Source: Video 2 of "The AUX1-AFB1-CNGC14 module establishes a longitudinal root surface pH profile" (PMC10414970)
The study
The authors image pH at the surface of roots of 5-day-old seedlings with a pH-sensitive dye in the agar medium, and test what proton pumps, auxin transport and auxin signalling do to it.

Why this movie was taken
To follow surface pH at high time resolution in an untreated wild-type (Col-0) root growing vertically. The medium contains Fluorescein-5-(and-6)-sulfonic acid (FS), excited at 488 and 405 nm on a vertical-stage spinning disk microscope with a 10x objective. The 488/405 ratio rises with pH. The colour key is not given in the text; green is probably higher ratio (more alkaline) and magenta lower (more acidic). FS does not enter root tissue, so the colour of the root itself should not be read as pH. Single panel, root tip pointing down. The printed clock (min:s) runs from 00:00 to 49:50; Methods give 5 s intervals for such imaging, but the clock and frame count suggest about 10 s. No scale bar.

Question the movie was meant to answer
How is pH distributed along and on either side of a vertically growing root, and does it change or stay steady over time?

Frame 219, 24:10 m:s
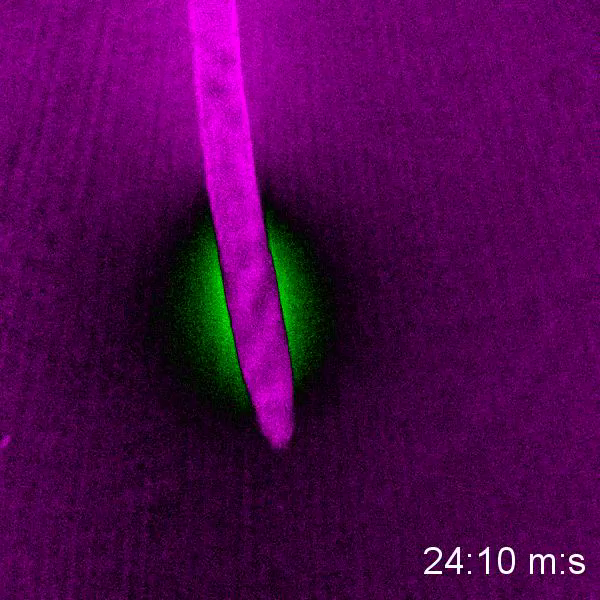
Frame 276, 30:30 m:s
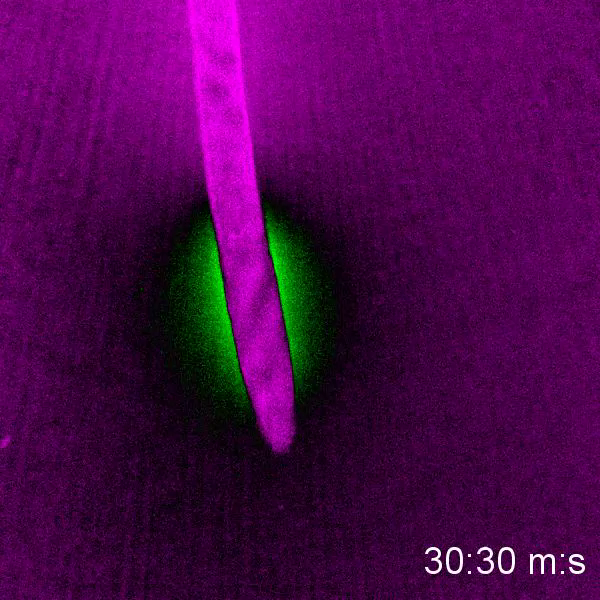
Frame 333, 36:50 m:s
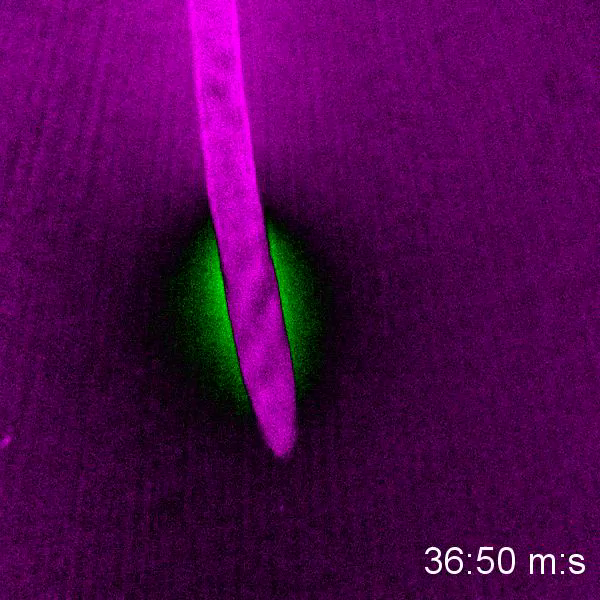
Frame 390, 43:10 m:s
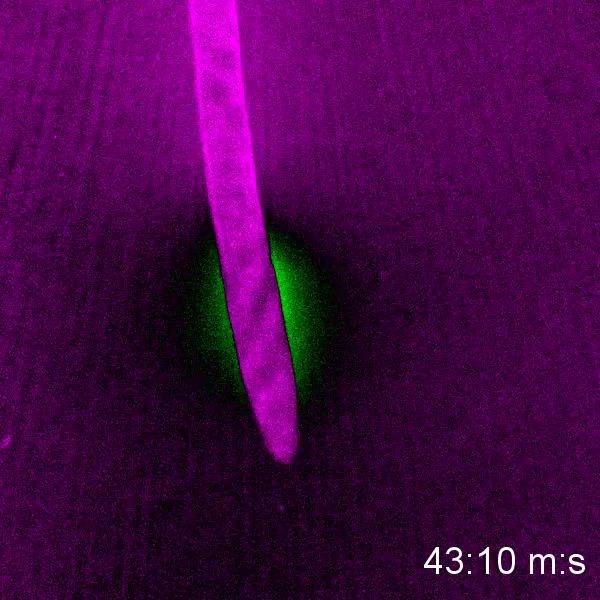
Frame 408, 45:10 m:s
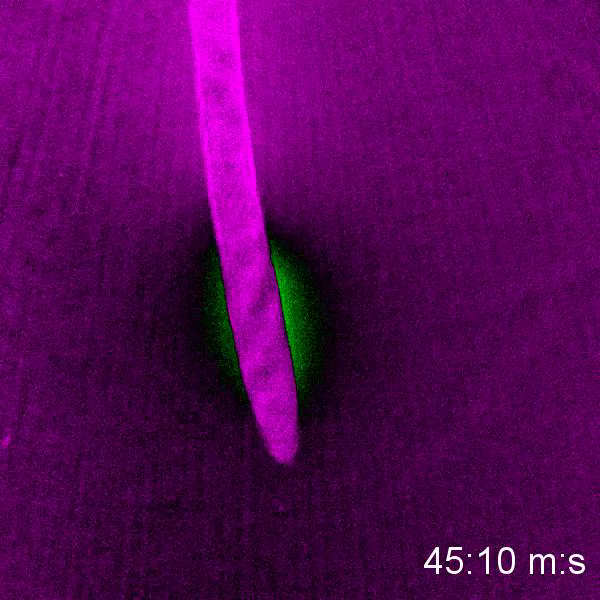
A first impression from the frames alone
Underside recoveries of net proton uptake appear first near the apex and then move shootward. In three separate recoveries (about 21:00-24:10, 28:20-30:30 and 46:30-49:50), the underside leads beside the meristem while the flanks are only level, or the upper flank is still slightly ahead, farther shootward. In the last one the notes put the match beside the meristem at about 47:30-48:00 and at the alkalinity peak only near 49:00. A repeated apex-first order is not expected if each flank fluctuates as one unit. Auxin is known to move shootward through the lateral root cap and epidermis, and its uptake and rapid signalling favour H+ influx, so pulses of auxin supply or influx signalling travelling shootward are possible. The link to auxin is inference. The lag is short, the displayed clock is coarse, and the tilt and tapered tip complicate comparison of the flanks.

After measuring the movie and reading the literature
Apex-first root pH recovery is partly threshold effect
Beside one tilted Arabidopsis root, the pH difference between the two sides swings almost as one unit; the lower side appears to recover tip-first largely because of a fixed offset between the sides, and the small real delay (about 20 seconds) is not found in the lower side itself.

The tests that would establish a travelling auxin signal (raw ratios, several roots, mutants or inhibitors) cannot be run here, and the one direct test of the claim, the timing of the underside alone, came out against it.

Roots of Arabidopsis carry an alkaline zone around the late meristem and transition zone, where more protons enter the tissue than leave it. In this untreated, slightly tilted root the two flanks of that zone fluctuate and exchange the lead. The first reader saw the underside regain its lead first beside the meristem and later farther shootward.

That order is visible: in 3 of 3 named recoveries the underside overtakes the upper flank first near the apex. But in the three losses of the lead after 21 min, the order is reversed. Both follow if the asymmetry swings together on a fixed offset, the underside being relatively strong near the apex and weak farther up. One unchanging axial pattern holds 92% of the variance and reproduces both orders; it explains almost all of the delay at 21 min, but only a third at 47 min. The visual order is therefore largely, not wholly, a threshold effect, which the reader listed as a refutation.

Something small remains. The left-right difference 150 px from the tip lags that at 70 px by about 22 s (95% range 8-31 s). It is apex-first in 8 of 9 swings, before and after matching the flank profiles; a null without travel reaches that count in 3.5% of runs, and an injected 20 s lag is recovered. The lag occurs in rises and falls. It does not come from the underside: that flank is apex-first in 3 of 9 swings and 0 of 3 named recoveries, whereas the upper flank is in 7 of 9 and 3 of 3. So if anything travels during the underside's apparent recoveries, it is the change on the upper flank. Pooled lags of either single flank are not resolved from zero.

Seen: a small phase gradient of asymmetry in one root. Untested: its cause. A shootward signal, slower local kinetics, or different time courses of the two flanks remain possible; the lag is largest next to the root, which speaks against agar diffusion. Neither other movie opened can test repetition.

The source paper plots what appears to be this root in Figure 5e, where tip-based wedges of asymmetry are visible. It describes fluctuations and attributes them to continuous rapid auxin response, without order or lag in the passages read. No paper I opened reports such a lag; Monshausen 2011 and Shih 2015 could not be read.

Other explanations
1. Shootward-travelling auxin supply or influx signal (about 0.2 as cause of the residual). Tests it needs, none possible here: raw 488/405 ratios, more roots, aux1/pin2/afb1 and transport-inhibitor time series. For: D lag, larger next to the root (33 s at 150 px against 18 s at 24-36 px out). Against: underside 3 of 9; delay differs between periods (-27 to +78 s); implied speed about 5-8 µm/s (inference) exceeds the usual polar auxin transport figure (established knowledge, not looked up).
2. Slower local kinetics shootward, no travel (about 0.3). Against: correlation half-width is not longer shootward (90 against 100 s). Not excluded.
3. Different time course of the two flanks mixing in D (about 0.3). For: upper and lower flanks are almost uncorrelated at 70-150 px (-0.06 to 0.15) and give different lags, 7 of 9 and 3 of 9 apex-first. Against: regressing out the common signal leaves 17-19 s.
4. Diffusion in agar (about 0.1). Outer bands lag inner by 7-18 s near the apex, as expected, but not at 150-170 px. Spread from the strongest site would make the apex lag. The innermost band may hold edge pixels.
5. Tilt: correcting it shrinks the offset; the lag stays about 22 s. 6. Flicker or duplicated frames: null +/-2 s. 7. Growth drift: 38 px in 50 min, profiles tip-anchored. 8. Dye pocket on solid medium: shown by the authors for dextran dyes, not FS; cannot be checked in this movie.

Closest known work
Nearest: PMC10414970 (opened, source paper). Same: probably the same root, left/right kymograph, left-right fluctuation, auxin explanation. Different: no axial order or lag; what is left as new is only the approximately 20 s apex-first lag of the difference signal in one root. PMC10468202 (opened): Insight on that paper, no lag. PMC10264606 (opened): auxin raises external pH in under 30 s, no axial order. PMC13384898 (opened by keyword, only references returned): nothing on fluctuation. PMC5862985 (abstract only): auxin-triggered Ca2+ waves between root cells. PMC7611683 (Serre 2021): not in the open collection. Monshausen 2011 and Shih 2015: not found in searches, not read; they may already report shootward spread.

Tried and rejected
Underside-only propagation: 3 of 9 swings, 0 of 3 named. Agar subtraction: raised the underside lag at 150 px to 15 s (-2 to 33) and at 170 px to 25 s (7 to 40), which favours the reader; not relied on because agar flicker correlates with the root signal only 0.42-0.56. Half-rise timing on single flanks: mixed signs. Spectral phase: no single delay. Video 3: too short. Positive control: an injected 20 s lag was recovered. My first wording, that profile matching removes nearly all delay, was too strong: 70 px still leads in 3 of 3.

